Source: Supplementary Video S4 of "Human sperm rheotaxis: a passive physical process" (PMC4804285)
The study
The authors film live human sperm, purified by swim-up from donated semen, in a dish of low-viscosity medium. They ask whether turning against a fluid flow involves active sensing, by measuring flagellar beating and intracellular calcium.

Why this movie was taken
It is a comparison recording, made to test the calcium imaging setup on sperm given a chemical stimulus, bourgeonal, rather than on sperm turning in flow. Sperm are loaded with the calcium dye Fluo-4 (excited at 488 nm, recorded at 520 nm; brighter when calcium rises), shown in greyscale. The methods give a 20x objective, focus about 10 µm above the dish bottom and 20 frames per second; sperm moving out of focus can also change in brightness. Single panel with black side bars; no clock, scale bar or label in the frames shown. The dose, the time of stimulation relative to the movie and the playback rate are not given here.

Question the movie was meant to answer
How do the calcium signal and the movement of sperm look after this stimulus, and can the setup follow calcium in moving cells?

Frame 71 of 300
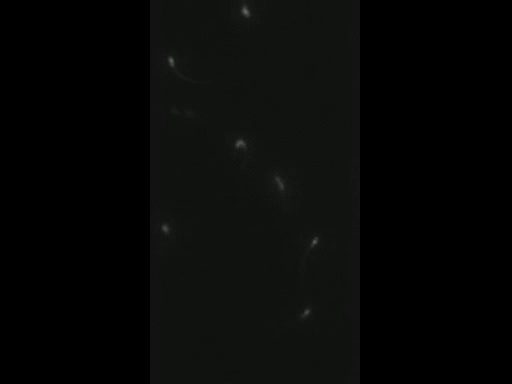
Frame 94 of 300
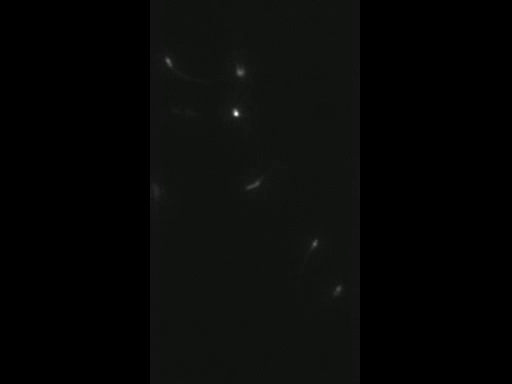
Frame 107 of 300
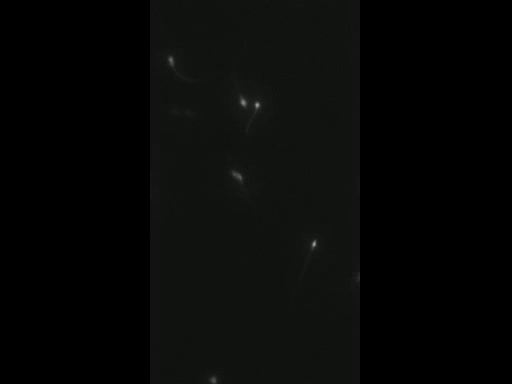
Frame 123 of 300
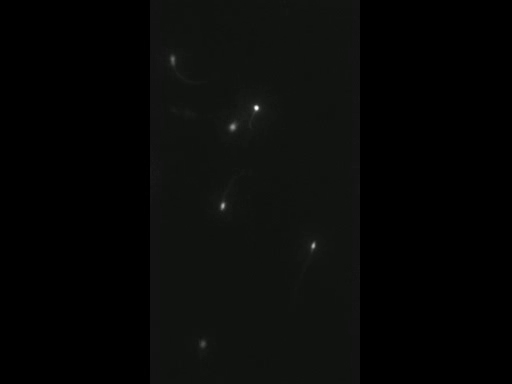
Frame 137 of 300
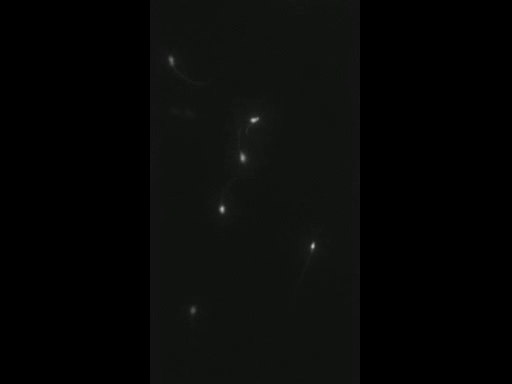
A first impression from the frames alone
Lasting Fluo-4 rises start at a similar time after each sperm entered the field, about 100 frames. Seen: the central cell's partner is at the field edge in frame 1 and brightens from about frame 113. The newcomer appears at the edge near frames 67-69 and climbs from about frame 168, roughly 100 frames later. The central and right-hand cells, present from frame 1, rise near frames 98-108. The three sperm that only crossed stayed about 80 to 105 frames and hardly changed. A bath stimulus should align cells by clock time, yet these align better by residence time. Inference: accumulated 488 nm exposure (dye-sensitised oxidative stress or photo-triggered calcium entry), or time since settling near the focal plane, could drive or gate the rise together with bourgeonal. The notes call the timing staggered but do not consider light exposure. Caveats: there are very few cells, exposure before frame 1 is unknown, the lit area may exceed the camera field, and the upper cell creeps up earlier (about frame 80).

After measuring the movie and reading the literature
Sperm calcium rise timing rests on one cell
In this movie of stimulated sperm, the idea that each cell brightens about 100 frames after entering view rests on one late-arriving cell and on its second rise; its smaller first rise comes at about the same moment as rises in three cells that were there from the start, so time in view is not shown to matter.

What could not be tested comes first. The movie has no control for light or solvent, and no marked injection. Only one brightening sperm is seen to enter, so 'time in view' is measurable in one cell. The cause of the rises is untested.

What is seen. Of eight sperm followed, three crossed without brightening, one brightened as a slow ramp, and four rose in steps. Single-step fits put the right-hand cell at frame 106, the central cell at 111 and the edge cell at 115. All three were in view at frame 1, so their clock time and counted residence are the same number by construction.

The newcomer enters at frame 64. Its largest step, at 171-173, is about 108 frames after entry, and on that choice the first reader's alignment holds. But it first rises by about a quarter near frame 111. This appears in all nine measurement settings, is kept until the second step, and is not explained by focus or by its bright neighbour. On first steps, the four cells agree by clock within nine frames, while the newcomer had been in view for only 47. The residence rule therefore depends on one cell and on skipping its first rise.

The clock reading has its own weaknesses. The central cell has an earlier rise near frame 82, the edge cell is noisy, the upper cell never steps, and a late crosser in view during frames 105-186 stays flat. The small chance value for clustering was computed after the fact. I claim only a rough common onset in four of eight sperm, at about 60%.

In the unstimulated calcium movie, one of ten back-tracked sperm shows a lasting step. Of five followed for 94 frames or more, four do not rise; the fifth rises at least 105 frames into its track, which keeps a light effect barely open. Light dose may differ between the movies.

The reader assumed a bath stimulus. The supplement describes local injection from a fine pipette at the field centre, with diffusion, though written for brightfield. Sperm near the centre rose most and peripheral crossers did not, but the latter also left early.

The paper shows the rise, including one two-step trace (Supplementary Fig. S2a), but no onset timing. Variable and spontaneous single-cell calcium rises in human sperm are published (PMC5972555).

Verdict: the newcomer's late step and the quiet crossers are real; alignment by time in view is not established, and nothing new is left standing.

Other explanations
1) Time in view / accumulated 488 nm light sets onset (reader): about 8% as main driver. For: largest steps of G, F, C, B fall 105-114 frames after entry or movie start; early leavers did not rise; the one S2 riser rises at least 105 frames into its track. Against: G's first rise at 47 frames; 4 of 5 S2 cells followed 94 frames or more do not rise; B, C and F were in view for an unknown time before frame 1; lit area and S2 light dose unknown. 
2) Position relative to a local source gates who responds: about 45% as part of the best reading (not exclusive). For: C, B and G come within 6-25 px of the field centre and reach 1.9-3.2x; L, E and H stay at least 91 px away and do not rise. Against: peripheral cells also left early; F is 73-79 px away yet steps sharply. 
3) Independent or spontaneous calcium activity: about 25%. For: the S2 riser; published spontaneous oscillations; C's rise at 82, A's ramp, G's late step. Against: clustering near 106-115. 
4) Focus or settling: about 5% for lasting steps. F stopped by about frame 60, well before 106; G's profile width is constant. 
5) Contact of G with C (15 px at frame 103) causing G's first rise: about 5-10%, not excluded; if true, the clock match is partly coincidence.

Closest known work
Nearest opened: PMC5972555 (passages): Fluo-4 single-cell imaging of human sperm; progesterone responses vary greatly between cells of an ejaculate and about 8% of donor cells oscillate spontaneously. Same: heterogeneous single-cell rises, some unstimulated. Differs: progesterone, no test of time in view. 
PMC4804285 (source): same movie; no per-cell onset timing. 
PMC12248556 (passages): cites bourgeonal as raising calcium; own calcium assay is plate-reader, other odorant. 
PMC8718804 (passages): blue light alters PC3 cell motility by intensity, not total dose; not sperm, no calcium onset. 
PMC8347727, PMC10266451, PMC3233563: listings only, not opened. 
Left as new: nothing established. No residence-locked Fluo-4 rise in sperm was found in the searches made.

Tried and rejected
Threshold onsets are criterion-dependent: G 110 at 1.1x, 163 at 1.3x, 175 at 2x. Rejected as causes of the steps: global gain step, defocus, spill from neighbours, repeated frames. Automatic S2 tracks (25 of 60 frames or more): 22 end at 0.68-1.09 of start, 2 at 0.30 and 0.43, 1 at 1.6; some low values probably reflect identity swaps or edge exits, so the 10 back-tracked cells are used for the count. Not run because impossible here: vehicle-only, low-light, antioxidant, map of the lit area, many cells with seen entry.

